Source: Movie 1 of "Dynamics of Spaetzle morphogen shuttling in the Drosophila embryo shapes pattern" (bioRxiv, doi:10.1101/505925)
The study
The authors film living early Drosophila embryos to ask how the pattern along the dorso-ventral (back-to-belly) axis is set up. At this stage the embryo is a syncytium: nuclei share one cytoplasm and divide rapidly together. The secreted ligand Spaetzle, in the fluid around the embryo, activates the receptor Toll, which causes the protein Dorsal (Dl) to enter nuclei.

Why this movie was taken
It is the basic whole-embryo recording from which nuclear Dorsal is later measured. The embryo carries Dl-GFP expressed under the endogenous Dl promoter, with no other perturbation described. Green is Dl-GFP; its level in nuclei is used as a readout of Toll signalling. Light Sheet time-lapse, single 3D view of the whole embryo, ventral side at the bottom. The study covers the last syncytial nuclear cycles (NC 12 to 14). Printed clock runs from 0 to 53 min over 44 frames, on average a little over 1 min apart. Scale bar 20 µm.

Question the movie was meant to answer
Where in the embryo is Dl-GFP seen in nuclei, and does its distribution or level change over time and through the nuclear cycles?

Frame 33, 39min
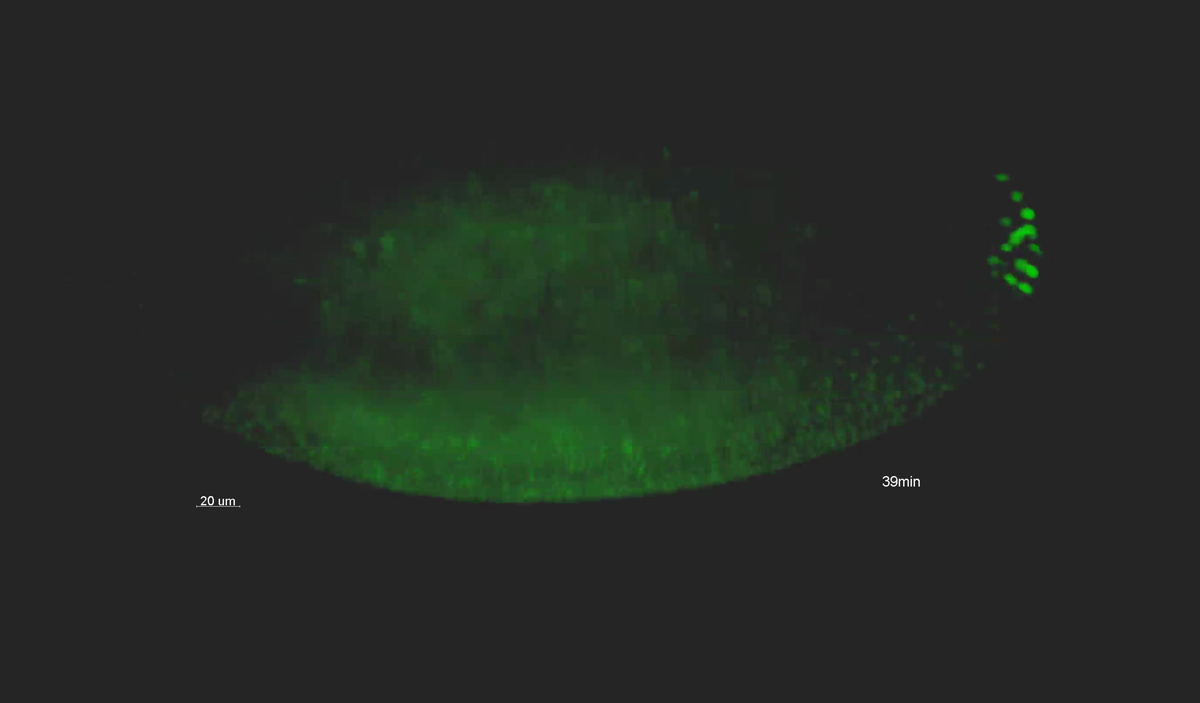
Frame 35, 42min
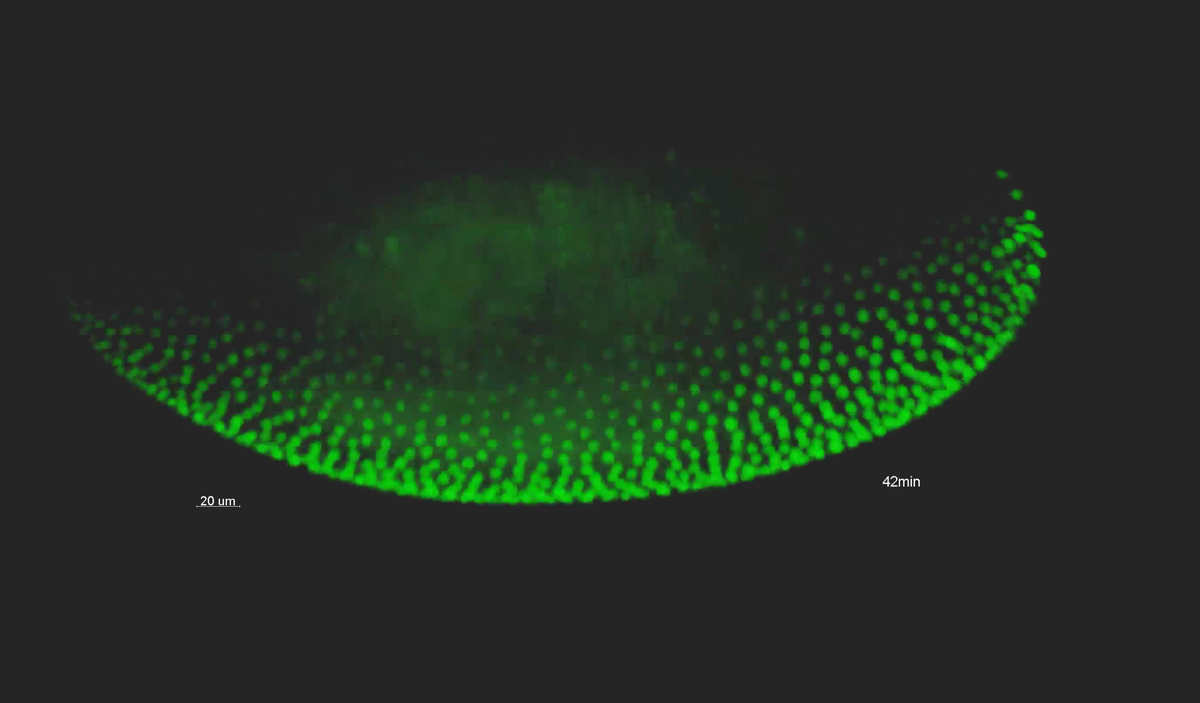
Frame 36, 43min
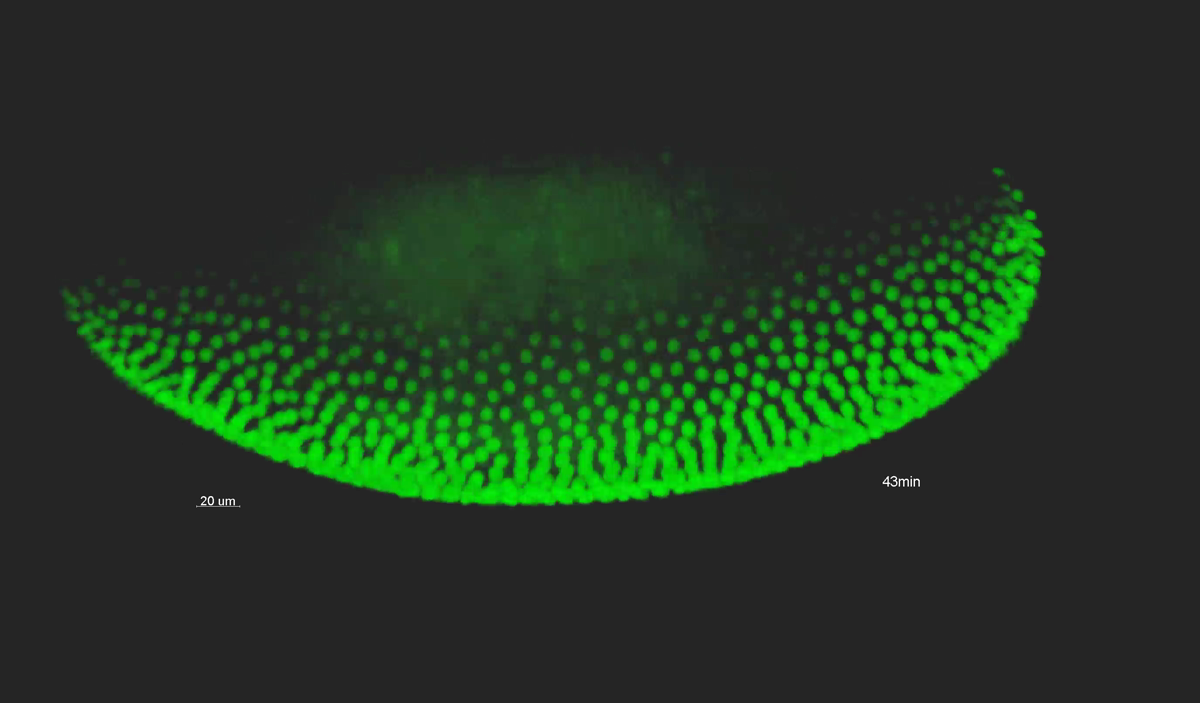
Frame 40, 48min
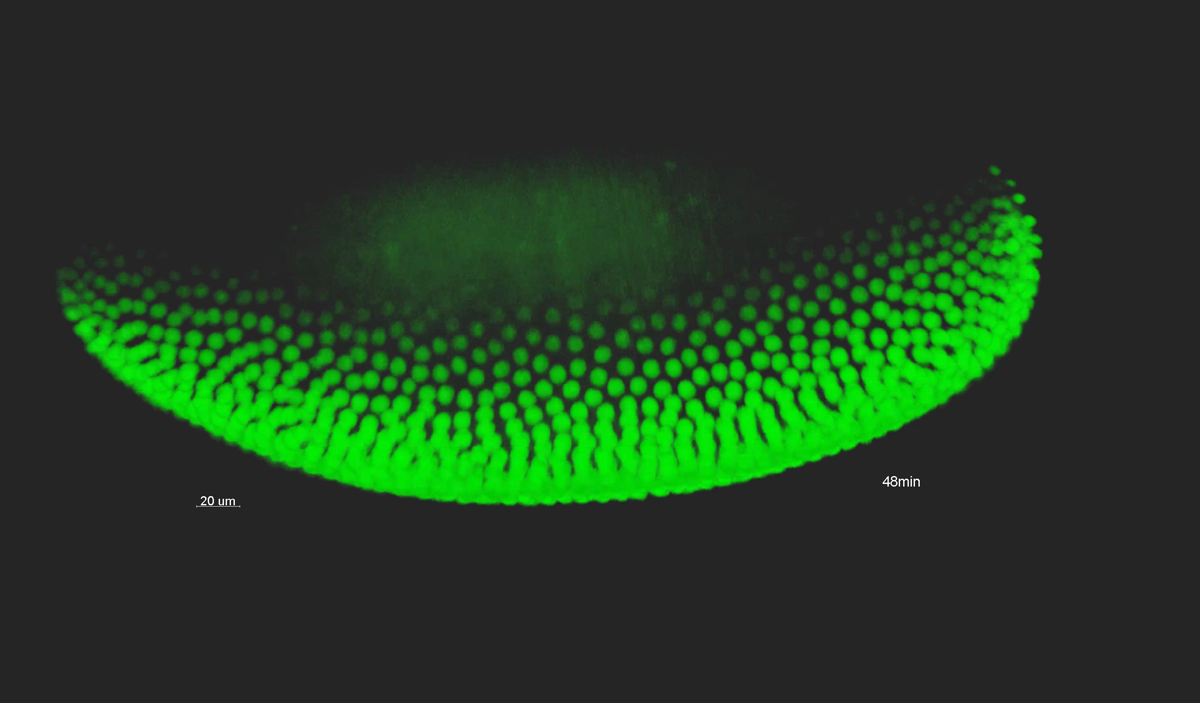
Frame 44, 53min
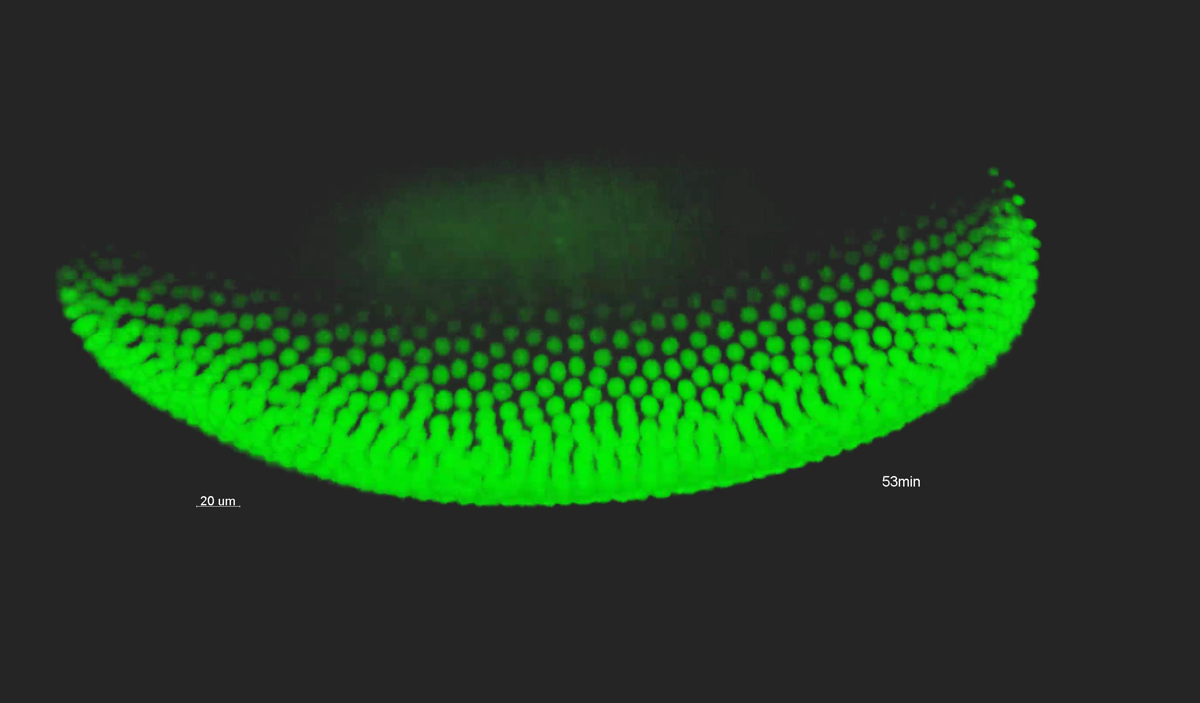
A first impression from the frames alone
Lower flank nuclei keep gaining Dorsal while the faintest upper rows stall or dim. Seen: from about 46 to 53 min lower and mid-flank nuclei brighten until they merge, while the uppermost visible rows do not gain and may fade slightly, with no nuclear cycle between to reset them. Inference: a fixed Toll activity should bring all nuclei toward steady levels in the same direction. Opposite trends suggest that the input itself sharpens, for example by active ligand moving or concentrating ventrally in the perivitelline fluid, or by Cactus feedback on the flanks. Bleaching and thinning haze could account for a small fall.

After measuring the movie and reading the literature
Flank nuclei stall while belly nuclei gain Dorsal
In the last nuclear cycle of one early fly embryo, nuclei nearer the belly keep taking up the patterning protein Dorsal while the faintest nuclei high on the sides stop gaining, or dim in mid-embryo; the authors already plot this as a main result.

Toll activity on the belly side of the fly embryo drives Dorsal into nuclei. The first reader saw that in the last interphase low flank nuclei keep gaining Dorsal-GFP while the highest faint rows stall or dim, and inferred that the Toll input itself sharpens.

The observation holds in one embryo. Of 91 mid-level nuclei in Movie 1, 84 rose from 46 to 53 min. Among faint nuclei overlapping the central haze, 26 of 26 fell; outside it, 19 of 41 fell and 22 rose. So the stall is general among the faint nuclei counted, but the dimming is seen only in mid-embryo, where the haze itself fades; after local background 8-10 grey levels of loss remain. Movies 2 and 3 show the same embryo, with the flank/ventral ratio falling from about 0.65 to 0.36. They are not independent repeats. Movie 2 appears rescaled frame by frame, and Figure 1D, on one scale, shows only a small flank fall.

This is a main result of the paper. Its text describes lateral overshoot and ventral increase, Figure 2 compares it with constant-input, diffusion and shuttling models, and Figure S1 shows nine wild-type embryos. Moving ligand, the reader's first suggestion, is the authors' Spaetzle shuttling. Declining levels on the dorsal side in live Dl-Venus data were already known and modelled with nuclear Dorsal-Cactus (PMC4400154).

The cause is untested here: no movie holds Toll constant, and there is no bleaching control. The argument that a fixed input cannot give opposite trends is not airtight. The paper's models fix the total of nuclear plus cytoplasmic Dorsal. In a toy simulation with fixed Toll and a shared diffusing pool, flank nuclei peak at 7-9 min and fall 3-14% while the midline rises. Parameters were not fitted, and the fall is smaller than in Figure 2B.

I tried to separate the two with the nuclear/cytoplasmic ratio in Movie 2. Nuclei and cytoplasm fall together in 10 of 10 flank strips, as pool loss, bleaching or haze would give. But between about 5 and 12 min the ratio falls slightly (3-11%) in 6 of 10 flank strips, mostly on one flank, which leans towards falling Toll. Over the whole cycle the answer changes with the assumed camera offset: at 0, seven strips fall; at 30, one falls and five rise. The test is therefore inconclusive.

Verdict: real, already in the source paper, with the authors' explanation reasonable but not required by opposite trends alone. A useful check on raw stacks would be bleaching-corrected flank cytoplasmic Dorsal over cycle 14.

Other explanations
1. Static Toll with a finite, diffusing Dorsal/Dorsal-Cactus pool drained ventrally. For: toy model, D=4-10 um2/s, flank peaks at 7-9 min and falls 3-14% while the midline rises 17-27%; flank nuclei and cytoplasm fall together in Movie 2 (10 of 10 flank strips, nuclei x0.62-0.88, cytoplasm x0.66-0.93); mobile Dorsal-Cactus reported. Against: predicts no N/C change but 6 of 10 flank strips fall by 12 min; fall smaller than Figure 2B; not fitted; does not explain the double peak. About 20% as main cause, 40% as contributor.
2. Fading haze, bleaching or background. For: central haze drops 72 to 62; fading in Movie 1 is confined to the haze zone; gain plus offset explains most of Movie 3; Methods subtract one constant per cycle and mention no bleaching correction in the parts read. Against: net falls of 8-10 remain after local background; uniform bleaching alone cannot raise lower nuclei. About 30% as main cause of the dimming.
3. Per-frame rescaling: inflates Movies 2-3 but does not change strip ratios. Under 10% as sole cause.
4. Cactus feedback or exit of nuclear Dorsal-Cactus: about 15%, not testable here. Percentages overlap.

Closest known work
Nearest: the source preprint 10.1101/505925 (opened), same embryo, same observation, same main inference; nothing of the card is left as new. Nearest other paper opened: PMC4400154 (passages), ventral rise and slow decline in dorsal-most nuclei in live Dl-Venus data, modelled with nuclear Dorsal-Cactus; it describes the width as constant, whereas here the gradient steepens. PMC11330768 (passages): intracellular Dorsal-Cactus shuttling as a way to bring Dorsal ventrally. PMC8722393 (passages): cites gradient re-establishment 10-15 min into cycle 14. PMC3469262 and PMC7513736 were not available.

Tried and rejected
My first draft said the flank N/C ratio was almost unchanged; with bootstraps it is not secure. The ratio also falls 14-25% near the belly at offset 0, where nuclei merge and raise the apparent cytoplasm, so the measure fails there. Ventral 'cytoplasm' rises x1.17-1.27, as the pool models also predict at the midline, but blur explains it too. Local-background subtraction of the brightest Movie 1 nuclei gave a false fall (164 to 128). Absolute Movie 2 values were not trusted. A 30-50 bin in a check had 5 nuclei, all rising, against the stall but few. Movie 3 peak-time and width steps crashed; nothing is claimed from them. No near-duplicate frames in Movie 2.

